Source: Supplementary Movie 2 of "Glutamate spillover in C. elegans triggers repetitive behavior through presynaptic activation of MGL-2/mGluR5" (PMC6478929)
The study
The authors remove the four CEPsh glia, which associate with the nerve ring (the central brain neuropil), or mutate the glutamate transporter gene glt-1, and study locomotion and neural activity.

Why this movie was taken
It shows freely moving CEPsh glia-ablated animals, for comparison with wild type (Movie 1) and glt-1 mutants (Movie 3). Glia were killed genetically by reconstituted caspase-3 expressed under the hlh-17 promoter from early L1. First-day adults (20 to 40 per plate in the methods) were habituated for 20 min on agar without food. One panel; worms are pale on black. Tracking software overlays colours: green, forward; red, backward; blue, turn; a magenta circle marks reversal onset. States are inferred as probabilities, so in-between colours (yellow, teal) may be mixtures; neither these nor the arrows are explained. Images taken at 2 frames per second, shown at 5x speed. No printed clock or scale bar.

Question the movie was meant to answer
How do animals without CEPsh glia move when exploring a plate without food?

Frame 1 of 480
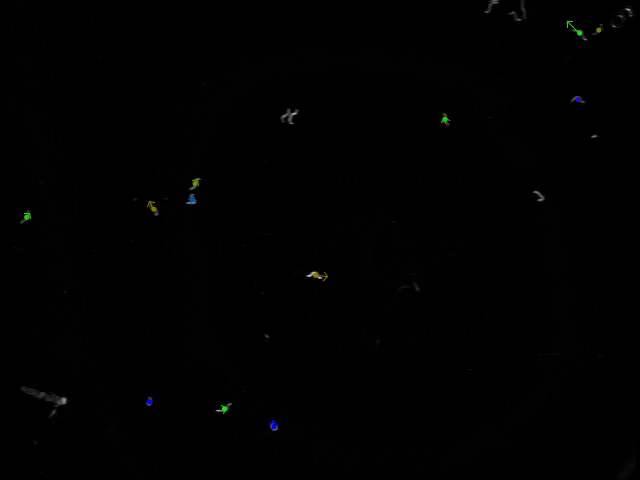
Crawling is set by command circuits in the nerve ring, where, from other work, interneurons such as AVB and PVC drive forward runs through B-type motor neurons, while AVA, AVD and AVE drive reversals through A-type ones. Reversals often lead into deep turns that reorient the animal. Off food, worms normally alternate runs with these manoeuvres to search nearby, and glutamate from sensory neurons and interneurons helps trigger the switches. Four CEPsh glia wrap the ring and carry the transporter GLT-1, which probably keeps glutamate from lingering or spilling between synapses. These adults have lacked the glia since larval life, so the movie probes how often a chronically unbuffered circuit changes state; the loss itself is not visible here.

The population is already behaviourally mixed and unsynchronised. Of about a dozen scored worms, four are in confident forward runs with shallow bends, three are turning, two of them curled into compact loops, and one more is probably turning. Four others have intermediate scores, perhaps because forward and backward are hard to separate from so little motion. No animal is marked as starting a reversal. Touching and peripheral worms go unscored. One instant gives postures but no switching rates, so no glial effect can be read yet.

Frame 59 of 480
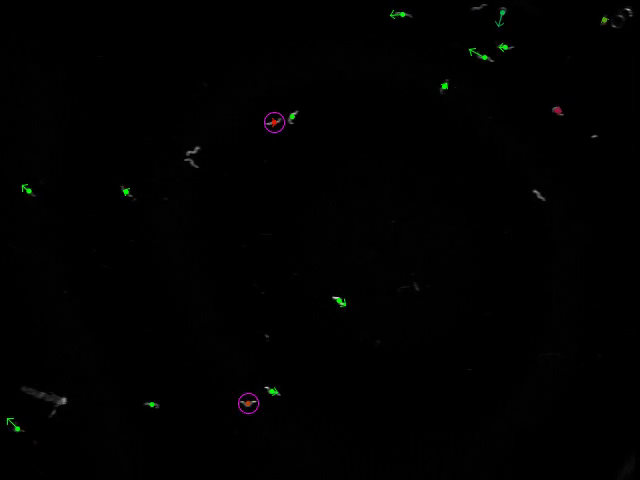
The glia-ablated animals complete whole reorientation sequences, so the command circuits still produce each state and its usual order. Within about half a minute (if each movie frame is one image), the lone worm near the plate's middle curls, starts a reversal, curls again and resumes forward crawling with little net travel. A lower worm uncurls and runs, then backs up, turns and leaves on a new heading; the worm nearest the left edge does much the same. By analogy with other work, AVA-driven backing hands over to head- and neck-bending neurons such as SMD and RIV, then to AVB-driven forward drive.

Worms remain unsynchronised: one stays in the turn state almost throughout, others run on, and two now start reversals among mostly forward animals. Internal state changes could explain this, although contact may trigger some near touching pairs. Lingering glutamate could make the reversal circuit easier to trigger, but wild-type worms also reverse off food, so excess switching needs the comparison movie.

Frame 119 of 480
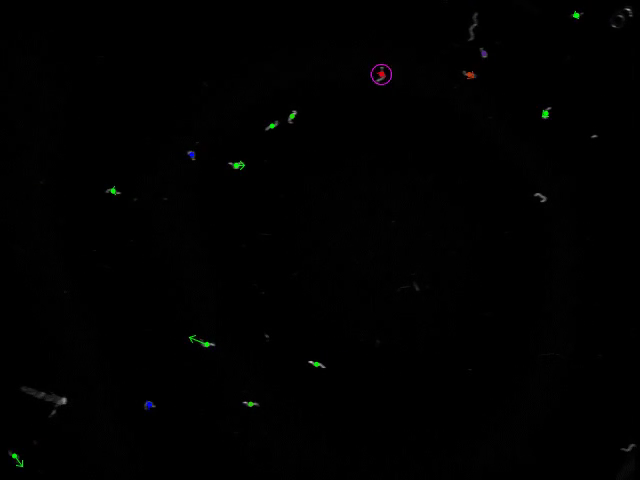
The glia-ablated circuit keeps leaving the forward state, and several animals reverse again before travelling far. A lower worm goes from reversal onset to turn to forward run within about 10 s (if each frame is one image), then leaves almost opposite to its old heading; the worm at the lower left also backs, turns and redirects. The brightest worm instead curves smoothly from one heading to another with no scored reversal, then slows, so gradual head-bend steering probably still works.

Other switches bring little movement. One worm in the upper pair reverses twice almost in place while its neighbour stays scored forward but hardly advances, so a forward score need not mean exploration. Two upper-right worms meet and then separate, one backing and the other later turning; touch, which in other work excites glutamatergic head sensory neurons, may have triggered this. Uncleared glutamate could favour such repeats, but contact and off-food search are alternatives.

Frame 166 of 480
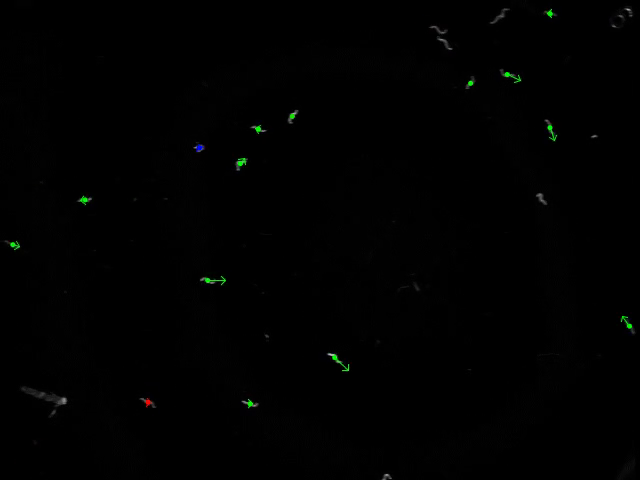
The glia-ablated worms change heading in two ways: by abrupt reverse-and-turn sequences and by steering during forward runs. One worm in the left-central group runs forward, reverses, stays curled for roughly 12 s (if each frame is one image), then resumes forward almost where it began. Its neighbour cycles through reversal, turn, forward and turn again with little travel, and the lower-left worm reverses about 10 s after leaving a long turn. Forward drive in these animals is probably too weak and short-lived to carry them away. The lower worm instead goes from reversal back to forward with no visible turn.

Two others keep forward drive while bending steadily one way: the brightest worm loops round, and the worm above it, after backing and curling for about 2 s each, arcs from leftward to rightward. This supports intact head and neck steering.

Most scored worms are now forward, so a snapshot hides the switching. Lingering glutamate could shorten runs, but so could off-food search, and the tight clusters leave contact possible.

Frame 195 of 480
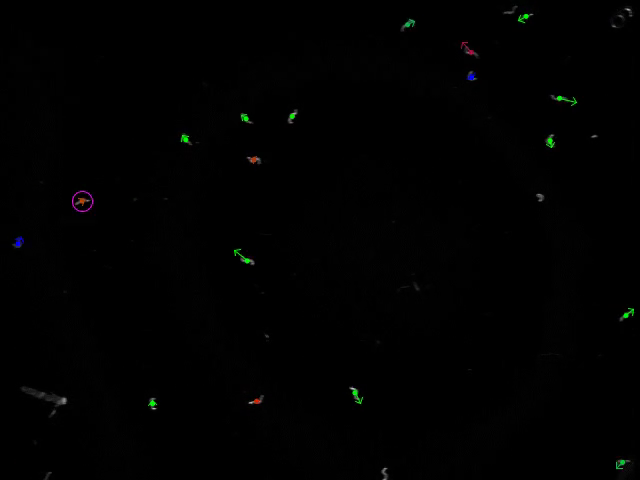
Within about 15 s (if each frame is one image), most of the glia-ablated worms scored as forward leave that state at least once, but their reversals have different outcomes. The worm near the right edge starts backing, curls for several seconds, then runs off on a new heading. The brightest worm reverses for under 5 s and continues almost as before, and one at the upper right likewise backs and resumes without a visible turn. The reversal command is probably sometimes too brief to engage turning neurons. The leftmost pair shows repeated switching: one worm starts two reversals about 12 s apart almost in place, which could reflect a reversal circuit primed by uncleared glutamate.

Contact remains a rival cause. In the upper group, a worm freed from a touching pair runs toward a curled neighbour, then backs away. Meanwhile, the left-central worm swings from rightward to leftward in one unbroken forward arc, so sustained forward drive and steering survive glial loss in at least some animals.

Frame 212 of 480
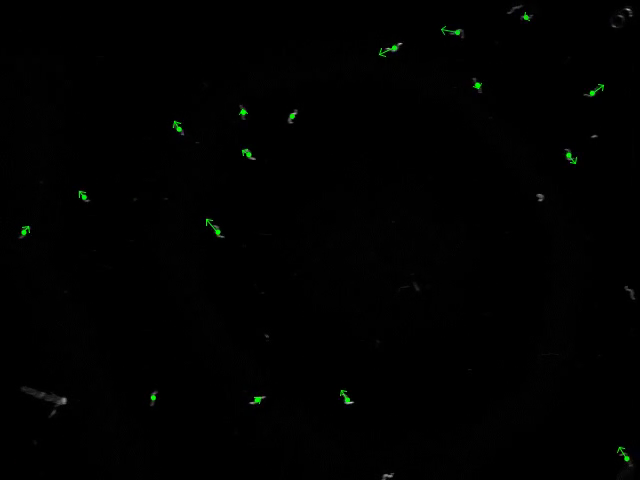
Every scored glia-ablated worm ends this interval in forward, so their circuits still return reliably to forward drive; losing the glia doesn't trap them in reversal. The alignment is probably chance, since they arrive by different routes over about 8 s (if each frame is one image). The upper worm of the leftmost pair completes a whole cycle almost in place: it backs, passes through a mixed reversal-turn score, curls and goes forward. That overlap fits a graded handover from backing to turning neurons. The left-central worm finishes a similar sequence, whereas two others go from backing to forward without a visible turn.

Reorientation also occurs without scored backing. The brightest worm curls straight from a downward run and leaves nearly opposite, while the lower-right worm loops through roughly three-quarters of a circle, always scored forward. Turning neurons are therefore probably recruited independently of AVA too. One upper-left worm stays forward-scored but immobile, so shared forward scores overstate exploration.

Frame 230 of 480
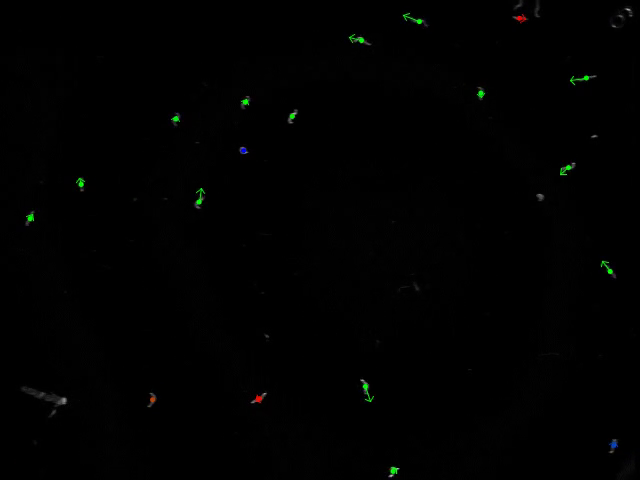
The shared forward state breaks up within about 9 s (if each frame is one image), which supports the chance reading of that alignment: each animal's circuit is switching on its own schedule. Five glia-ablated worms enter turns, with no scored backing beforehand in the frames shown. One near the right edge curls for a second or two and leaves leftward, while the left-central worm is still tightly curled after about 5 s. The turning neurons are therefore probably recruited straight from forward drive, although a very brief reversal could be missed.

Three others start backing but barely move. The lower-left worm holds a mixed, mostly backward score for about 6 s, perhaps because AVA-side drive is weak or competing with AVB. The uppermost worm reverses with unscored animals beside it, so touch rivals uncleared glutamate there.

Meanwhile, the brightest worm swings through roughly half a circle while staying forward, and two upper worms run steadily leftward, so glial loss still permits sustained runs and steering.

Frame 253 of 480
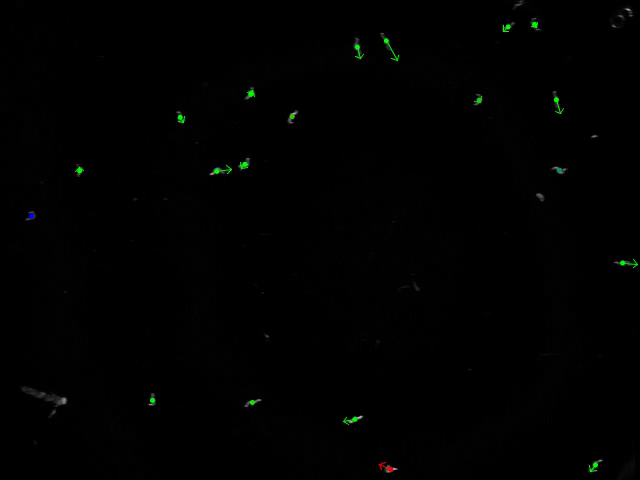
Backing now leads into turning in five of the glia-ablated worms within about 12 s (if each frame is one image), so the handover from reversal to turning neurons works reliably here. The right-edge worm is the clearest: it starts backing, curls and is running off on a new heading in about 4 s, while its upper neighbour is still leaving its turn. Both lower-left worms finish the cycle almost in place. The mixed score I read as weak or contested AVA-side drive was therefore more likely a slow but genuine reversal. The leftmost worm backs directly away from its former heading, then curls.

Two upper worms again curl without scored backing and emerge heading downward, one after about 5 s. A companion running leftward redirects by a smooth forward arc instead.

The left-central worm uncurls, barely moves and curls again, as if turn drive is easily rekindled. Uncleared glutamate could contribute, but off-food search remains sufficient.

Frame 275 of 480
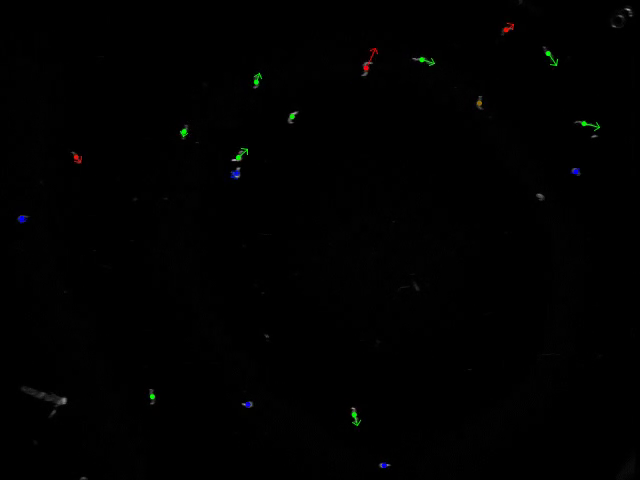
Contact is probably enough to trigger a reversal in at least one glia-ablated worm. In the left-central pair, one runs head-on at its neighbour, backs away for under 2 s (if each frame is one image), resumes forward and slips past, after which the neighbour curls.

Contact can't explain every switch. Four worms not visibly touching another are marked as starting to back within about 1 s, including an upper worm that reverses along its path after a steady run and the left-hand worm. Lingering glutamate or ordinary off-food switching could drive these. A shared vibration could explain their near-coincidence, but most other worms do not back up with them, and reversals are frequent enough on this plate for such a cluster to arise by chance.

Turn drive varies: the lowest worm goes from backing into a turn that is still unfinished after about 9 s, while the one above it curls twice without scored backing before leaving downward. Two upper-right worms instead arc smoothly from downward to rightward, so forward steering continues to work.

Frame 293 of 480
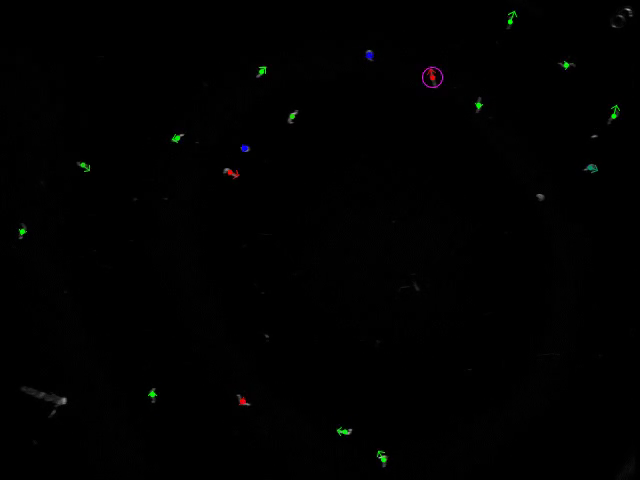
Forward drive in two glia-ablated worms collapses soon after it returns. The lower worm of the left-central pair and one at the bottom left both uncurl, crawl forward for about 5 s and back up again (if each frame is one image). AVA-side circuits are probably easily re-excited, which uncleared glutamate could favour, though off-food search could too. The left-edge worm also uncurls, but its reversal mark lasts a single image with no backward movement, and the lower-left worm flickers between backward and forward scores in place. These two are more likely stalls than reversals.

Contact looks less important here. The upper worm of the pair has already separated from its neighbour when it reverses and curls, and an upper worm arcs from rightward to downward before backing with no other animal touching it.

Three of the four near-coincident reversals become turns. The left-hand animal then leaves roughly along its backing direction, redirecting its run. The lowest worm's turn lasts about 16 s in all, so exit from the turn state varies widely. Right-hand worms still steer smoothly.

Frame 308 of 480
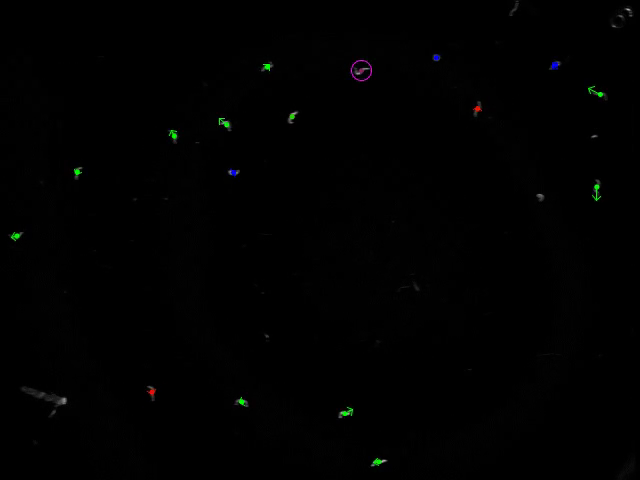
The reversal circuit in the glia-ablated worms hands over to turning neurons without visible contact. Within about 7.5 s (if each frame is one image), two well-separated upper-right worms back up along their paths, pass through mixed reversal-turn scores and stay in the turn state, one curling into a compact loop. These blended scores again suggest a graded handover. The lowest worm completes the whole cycle, from forward through backing and turn to forward, in about 6 s with little travel.

Backing and turning remain separable: two left-hand worms enter turns without scored backing, one leaving nearly opposite to its old heading, while a bottom-left worm goes from backing to forward without a scored turn.

Forward drive is also fragile. The top-centre worm uncurls and runs for about 6 s, then stalls as a reversal onset is marked, with no backward movement yet and no neighbour touching it, so lingering glutamate or off-food search fits better than contact. Yet the worm above the lowest one swings from leftward to rightward entirely in forward, so steering persists.

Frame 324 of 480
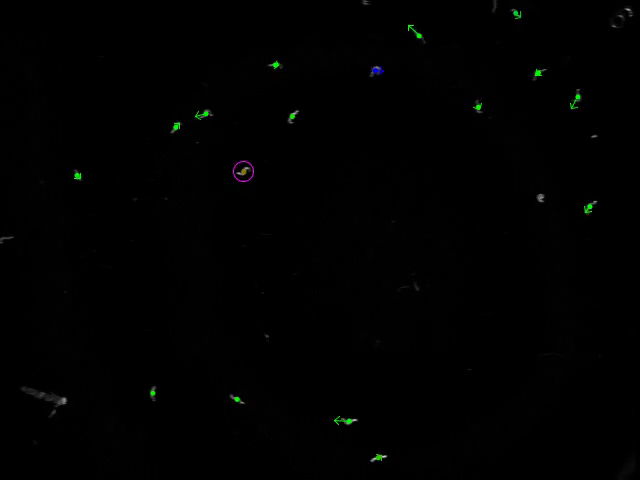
Forward drive returns in nearly all the scored glia-ablated worms within about 8 s (if each frame is one image), so they again escape reversal and turning readily. Both upper-right worms leave their turns early and run off in different directions, upward and leftward. Three others, at the lower left, the left and the upper right, go from backing to forward without a scored turn but hardly move.

Reversal marks don't all mean backing. The top-centre worm's marked onset is gone in the next image without backward travel, probably a stall; about 3 s later it truly backs along its path for about 2 s and enters a turn that is still unfinished. The left-central worm uncurls and runs for only about 6 s before a new reversal is marked. Neither visibly touches another animal, so easily excited AVA-side circuits are plausible, from uncleared glutamate or from off-food search.

Turning neurons still act without scored backing: a lower worm curls briefly and leaves opposite to its old heading, and a right-hand runner redirects downward. One upper-left worm stays in place despite its forward score.

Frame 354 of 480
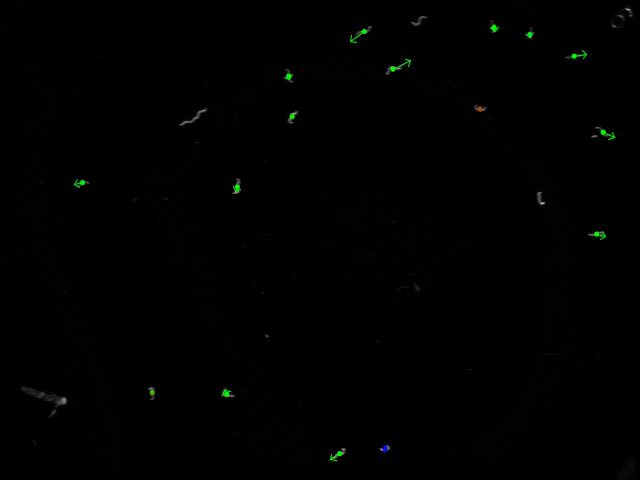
The glia-ablated worms run the full reorientation program fast and often, with several using it to reverse their heading within about 15 s (if each frame is one image). The top-centre worm leaves its turn, runs down for only a few seconds, then backs, curls and runs off up and rightward. An upper-right worm passes from backing through a turn to an outward run in roughly 6 s. The lower left-running worm's score blends from backing into turn, again suggesting a graded handover.

Turning still occurs without scored backing: the left-edge worm curls and leaves leftward, while one right-central worm curls for about 5 s, barely advances and then backs. No neighbour touches that last animal, so rekindled AVA-side drive fits, from uncleared glutamate or off-food search.

Two pairs meet and go unscored, so contact responses are partly missed; from the top pair, one worm emerges still running leftward, so touch need not redirect it. Both right-hand worms steer by arcs, though the lower one scores a turn for about 1.5 s.

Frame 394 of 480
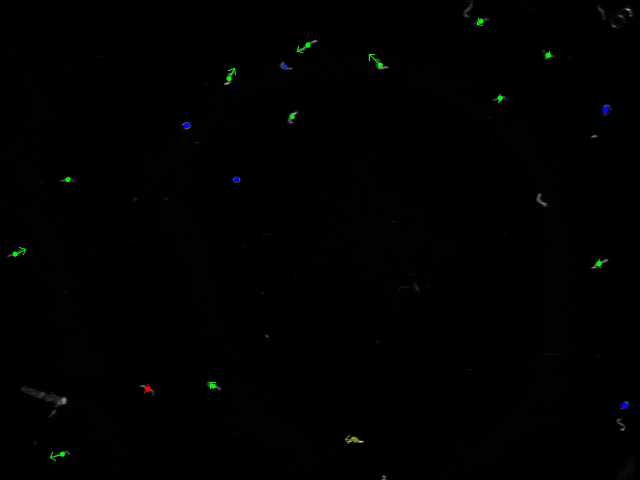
Forward drive is hard to hold in some glia-ablated worms even without visible contact. Within about 20 s (if each frame is one image), the left-central worm runs two reorientation cycles almost in place: a marked reversal and tight curl, about 4 s of forward crawling, then about 2 s of unmarked backing that blends into a second curl. The left-edge and lower-left worms likewise finish turns, crawl forward for 8 to 10 s and then back up. Uncleared glutamate could excite AVA-side circuits this way, though off-food search could too.

Contact may have different outcomes in the two partners. When the upper-left pair separates, one worm runs on while the other holds a mixed forward-backward score for roughly 8 s, then starts a marked reversal, retreats for about 5 s and curls.

The top-centre worm curls without scored backing and leaves leftward, opposite to its earlier run. Three outward runners at the right swing through large arcs mostly scored forward, perhaps responding to the arena's edge, though one curls for under 2 s partway and again at the end, and another, near the corner, is finally marked as starting a reversal while its score is mostly turn. Head steering therefore still redirects long runs. One upper-left worm stays motionless throughout, despite its forward score.

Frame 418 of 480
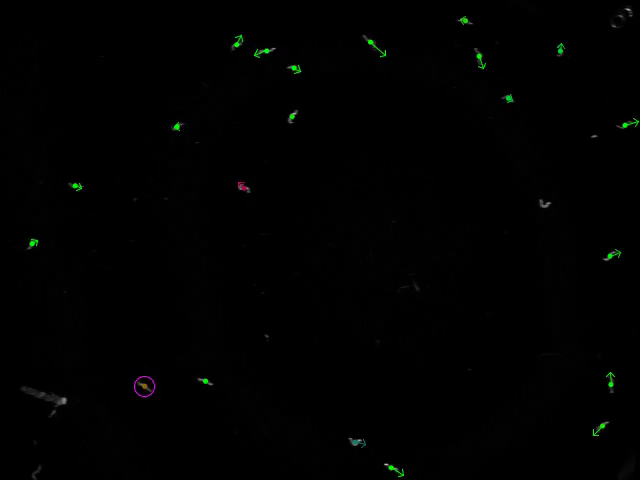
Forward drive returns in most glia-ablated worms, but for some only briefly. The left-central worm uncurls, runs for roughly 5 s (if each frame is one image), then backs along its path toward another turn with no neighbour touching it. The lower-left worm switches from backing to forward without a scored turn, hardly advances, then starts a marked reversal. In both, AVA-side excitation is probably easily rekindled, by uncleared glutamate or by off-food search.

Two isolated worms, at the left and right, complete backing, turn and forward within about 6 to 10 s, and leave roughly along their backing direction. The top-centre worm reverses its heading without scored backing, arcing over the top into a brief turn and leaving down and rightward.

Two pairs that touch then separate, with all four members scored forward on diverging paths, so contact need not leave a lasting reversal, though brief backing could go unscored. The motionless worm keeps one fixed posture, so its forward score is probably not evidence of AVB drive.

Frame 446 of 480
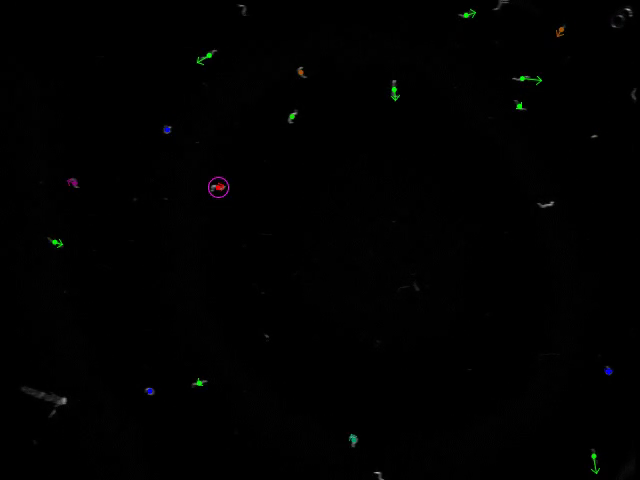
The forward bias breaks up again: within about 14 s (if each frame is one image), roughly half of the scored glia-ablated worms leave forward drive, with nine reversal onsets marked, each on its own schedule. The left-central worm finishes its backing and curl, runs for about 9 s, then starts another marked reversal, with nothing touching it. The lowest tracked worm does the same after about 4 s forward. Both again fit easily excited AVA-side circuits, though off-food search could do this too.

Reversal strength varies. The lower-left worm backs for roughly 8 s with little travel before curling, whereas the lower-right worm backs briefly and continues without a scored turn. Its neighbour arcs outward, backs away from the right edge and curls, so a boundary cue may contribute. The topmost worm completes backing, turn and forward in about 7 s, leaving opposite to its old heading.

Two upper worms instead steer smoothly throughout, so sustained forward drive survives in some animals.

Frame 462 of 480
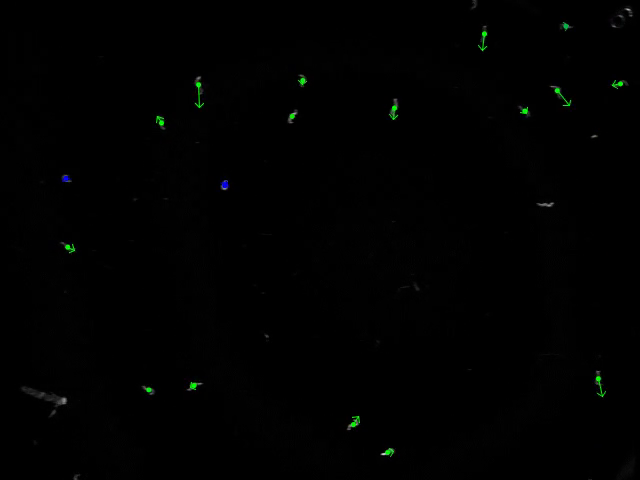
Forward drive returns again: within about 8 s (if each frame is one image), 15 of 18 scored glia-ablated worms are forward, and I see no new reversal begin. The command circuits therefore don't reverse constantly, although among animals switching independently a lull of this length is likely by chance and need not mean a shared state. The left-central worm's marked reversal lasts only about 2 to 4 s, passes through a mixed reversal-turn score and gives way to a tight curl that is unfinished after at least 4 s. The left-edge worm makes the same graded handover and stays in its turn for over 6 s.

Exits from turning differ. The right-edge worm uncurls and runs downward, no longer outward, so its turn redirected it. The lower-left worm and an upper-left one regain a forward score but barely advance, suggesting weak forward drive.

Several upper worms, and one entering at the bottom, bend their runs smoothly without scored reversals. Intact steering and sustained runs therefore limit any simple claim that uncleared glutamate dominates, and off-food search still fits.

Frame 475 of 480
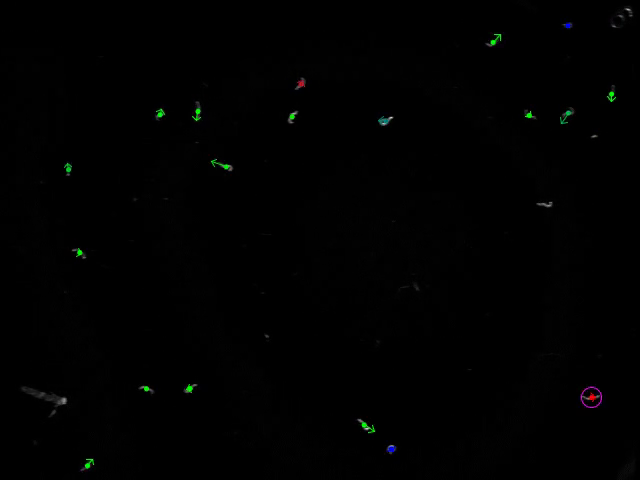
The pause in new reversals ends: three glia-ablated worms start backing within about 6.5 s (if each frame is one image), with no neighbour touching them. The lowest worm backs for only about 1 to 2.5 s, creeps forward, then curls, so its reversal and turn are separated by a scored forward phase. This suggests that turning neurons can follow a reversal without a direct handover. The right-edge worm arcs from downward to leftward before its reversal begins, while a slow upper-central worm starts backing from near standstill.

Turning neurons also act without scored backing. The left-central worm leaves its long curl, runs for about 4 s, curls briefly and leaves leftward; the worm above the lowest one likewise redirects in a second or two. Several upper-right worms steer through smooth arcs.

Short runs and recurring reversals remain compatible with poorly cleared glutamate, but off-food search also fits. Switching and displacement must be compared with wild type before either is blamed on glial loss.

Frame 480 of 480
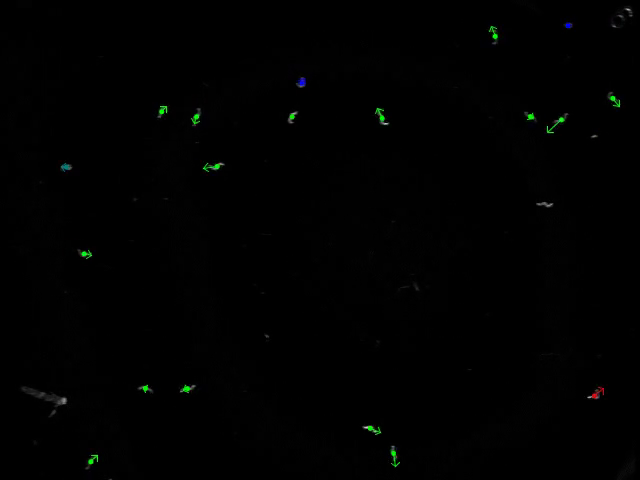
Both open reversals move on at different speeds within about 2.5 s (if each frame is one image). In the upper-central worm, backing gives way through a mixed reversal-turn score to a curl within roughly a second, again suggesting a graded handover to turning neurons. The right-edge worm instead keeps backing, rightward and away from its earlier heading, so AVA-side drive probably lasts longer there.

Turning circuits also switch on and off without new reversals. The left-edge worm curls straight from forward and is nearly out after about 2 s, while the brightest worm finishes its turn and leaves upward. The lowest worm uncurls and runs downward. The left-central worm holds its leftward run, and two upper-right worms steer smoothly.

The glia-ablated animals end with 15 of 19 scored forward, though some hardly advance. Overall, they keep every motor state and its transitions, but start about 1.6 reversals per worm per minute, against about 0.4 in the wild-type movie, and crawl forward more slowly. Off-food search alone can't explain that gap, because wild type was filmed off food too. Uncleared glutamate remains a plausible cause of the extra reversals, but nothing here measures it.

